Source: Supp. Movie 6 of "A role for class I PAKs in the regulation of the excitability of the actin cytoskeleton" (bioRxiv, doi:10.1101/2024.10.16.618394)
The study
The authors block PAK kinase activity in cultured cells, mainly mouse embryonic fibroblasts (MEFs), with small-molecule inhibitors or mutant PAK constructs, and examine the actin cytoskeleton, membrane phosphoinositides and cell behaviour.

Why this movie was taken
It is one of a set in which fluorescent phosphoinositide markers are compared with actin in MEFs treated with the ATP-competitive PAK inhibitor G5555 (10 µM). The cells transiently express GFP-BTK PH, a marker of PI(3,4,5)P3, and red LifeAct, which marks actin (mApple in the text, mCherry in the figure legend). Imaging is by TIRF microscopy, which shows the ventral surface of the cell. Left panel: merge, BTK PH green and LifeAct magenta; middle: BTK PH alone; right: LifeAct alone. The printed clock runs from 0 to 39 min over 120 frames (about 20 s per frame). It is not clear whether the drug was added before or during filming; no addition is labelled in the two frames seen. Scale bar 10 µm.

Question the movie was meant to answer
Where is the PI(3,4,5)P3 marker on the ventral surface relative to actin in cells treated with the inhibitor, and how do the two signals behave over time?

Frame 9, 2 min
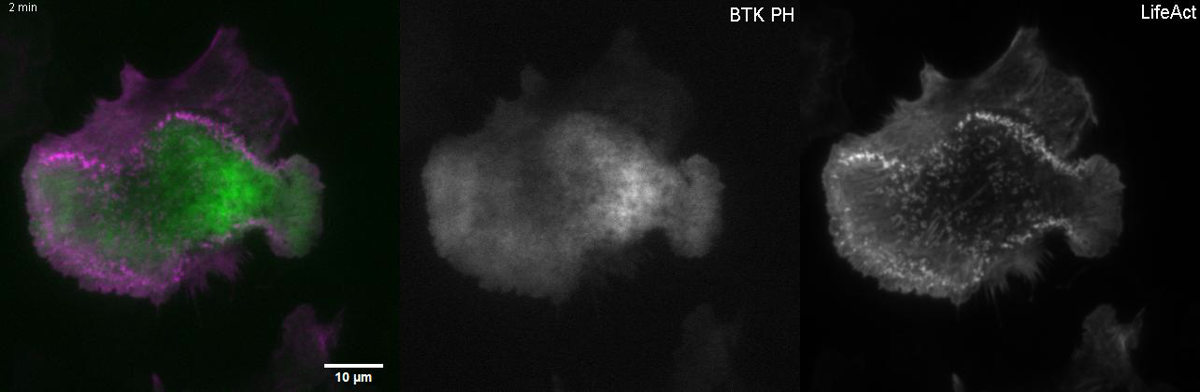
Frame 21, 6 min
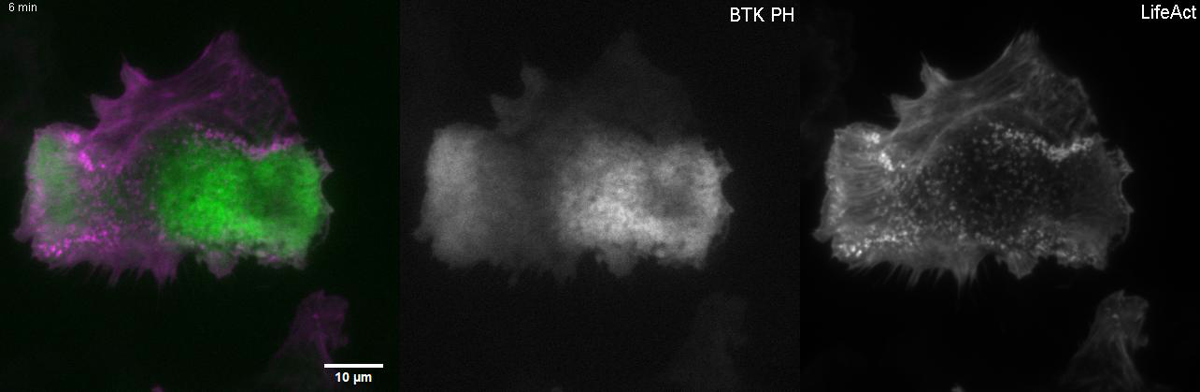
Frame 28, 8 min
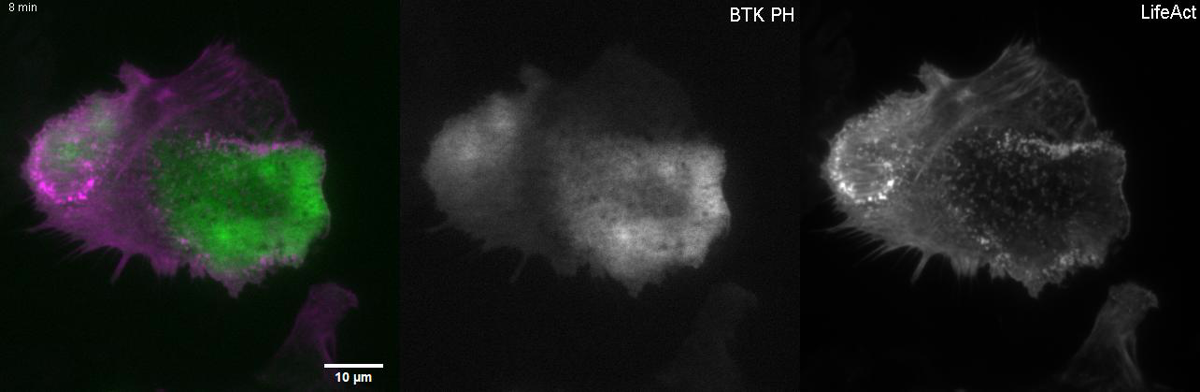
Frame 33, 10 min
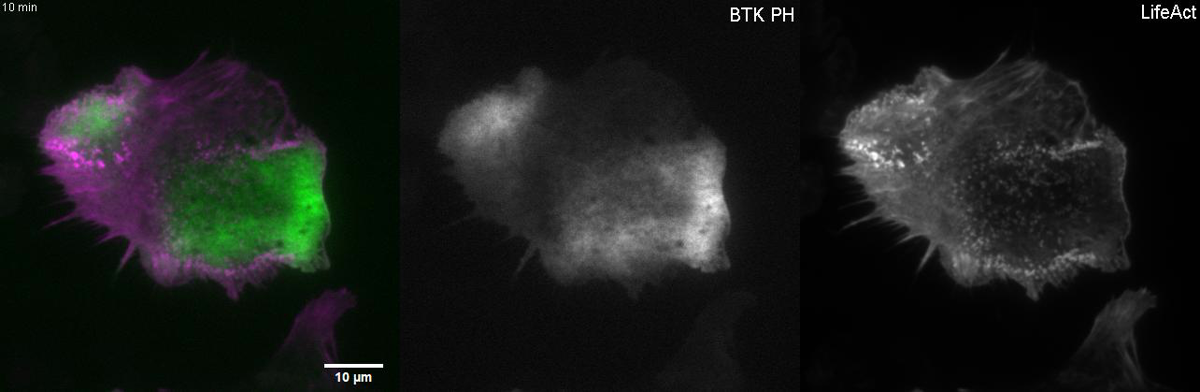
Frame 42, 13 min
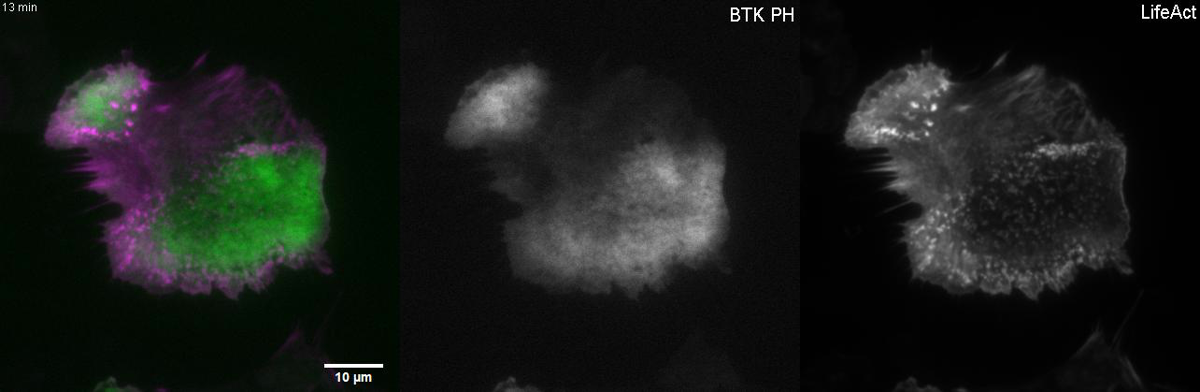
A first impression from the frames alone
A PI(3,4,5)P3 territory travels along the free edge with its bright actin puncta at the rear. BTK PH moves from the lower part of the far end to the notch beside the upper lamella. LifeAct puncta regroup as an arc, cluster and then oblique band on the side the marker has left. The free edge ahead has only weaker actin. Actin concentrated behind the lipid suggests a rear boundary, perhaps where PI(3,4,5)P3 is degraded and podosome-like cores form, rather than a simple protrusive front. The cause is inferred.

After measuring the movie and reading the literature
Bright actin dots trail a moving lipid patch
In one fibroblast treated with a PAK inhibitor, one patch of the membrane lipid PIP3 shifted along the cell edge while an arc of bright actin dots closed in behind it, probably one side of an actin ring whose leading side had faded.

What caused the movement is untested: no phosphatase reporter, inert membrane marker or acute inhibition during travel exists in these movies. The first reader's observation itself holds, for one event in one cell.

At the left end of a G5555-treated MEF, the PI(3,4,5)P3 marker leaves the lower corner and gathers beside the upper lamella over frames 21-38, shifting about 16 um while its territory shrinks from 173 to 79 um2. Up to frame 30 this is not simply membrane lifting away: in ground vacated by frame 28 the lipid signal falls from 83 to 36 while LifeAct stays level. Later the rear edge retracts, and part of the loss is retraction. Almost none of the ground gained up to frame 34 was newly spread. A kymograph shows a tight band of puncta sweeping along the trailing border at about 4 um/min, and rear actin exceeds actin ahead in 15 of 18 frames.

Two details change the first picture. At frames 21 and 23 the leading puncta were brighter than the trailing ones; that stationary line then fades and the lipid passes it. The arc is also part of a U-shaped ring lining the inward side. We read the event as an incomplete actin ring around a PIP3 domain at the free edge.

Rear actin is not a general rule. Over all internal borders of Movie 6 it does not depend on lipid advance or retreat, and advancing borders were slightly brighter in frames 20-40. In the rest of the cell, lipid falls had almost no actin peak. A ring inside the cell in Movie 4 was brighter ahead in 4 of 7 frames. In Movie 7, at the edge, puncta contrast was higher at the rear in 5 of 5 usable frames, although total LifeAct peaked higher at the rear in only 3 of 5. Edge contact may explain the difference, but that is three domains in three cells.

PIP3 breakdown at the arc remains a correlation: actin peaks within about a frame of the lipid's half-fall. 'Podosome-like' is the authors' term, supported by vinculin staining.

The source already reports PIP3 inside travelling rings and incomplete rings behind protrusions with a narrower actin band at the edge; Fig. 4A is a static scan of this cell. The journal version marks puncta at the rear of the protrusion. Border actin around growing or shrinking PIP3 areas is known in Dictyostelium. What is left as new is one measured sequence. Next test: full-rate PIP3, actin and SHIP2 or PTEN imaging of many domains, scored by edge contact.

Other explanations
(1) Lipid breakdown at the arc drives the move (first reader): about 20 % as a contributor, not exclusive. For: actin peaks at the lipid fall. Against: a bright puncta line also stood still on the leading side; no general link with retreat in Movie 6; in the rest of the cell falls had almost no actin peak (prominence 1.12, rises 1.28). Not tested directly.
(2) TIRF height or lift: about 5 % for frames 21-30, since LifeAct is unchanged as BTK halves; a real part of the loss after frame 28. No inert membrane marker was imaged, so it is not fully excluded.
(3) Ordinary protrusive front: under 5 %; 0-2 um2 newly spread to frame 34.
(4) Actin gathered by edge retraction or contraction: about 15 %. For: the rear edge retracts, leaving fibres. Against: separate puncta, continuous with the ring, are seen before the retraction.

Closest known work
Nearest: PMC12273633 (opened, passages), the journal version of this study. Same: PIP3 inside travelling rings, puncta at the rear of the protrusion. Left as new: one measured sequence, leading line fading and rear arc closing with the lipid fall.
PMC2851664 (opened, passages), Dictyostelium: actin wave at the border of PIP3-rich membrane; direction can change so the area grows or shrinks. Differs: amoeba, continuous wave.
PMC5481797 (opened, passages), circular dorsal ruffles: rings expand, reverse, contract, or pin near the cell edge, PIP3 inside. Differs: dorsal.
PMC12111861 (opened, passages), review: SHIP2 lags actin by about 21 s in macrophage waves; supports a phosphatase here only by analogy.
PMC3206032 (opened, passages): ventral F-actin waves, 1.61 um/min in U2OS, also in MEFs. Differs: no lipid territory.
PMC7616836 (opened, passages), review: PIP3 domains recruit actin to their rim.
PMC4370635, PMC5765046: abstracts only, moving or dividing podosome rosettes.

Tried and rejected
Misregistration, repeated frames, saturation: rejected. Lift-off as main cause: rejected for frames 21-30 only. Retreating-border rule: not supported in Movie 6. First Movie 4 sector test used a wrong scale and too small a radius; discarded, replaced by a check. Movie 7 frames 115-125 dropped because the front is outside the field. Kymograph cell-edge positions in a check ran to the track end and are not used.

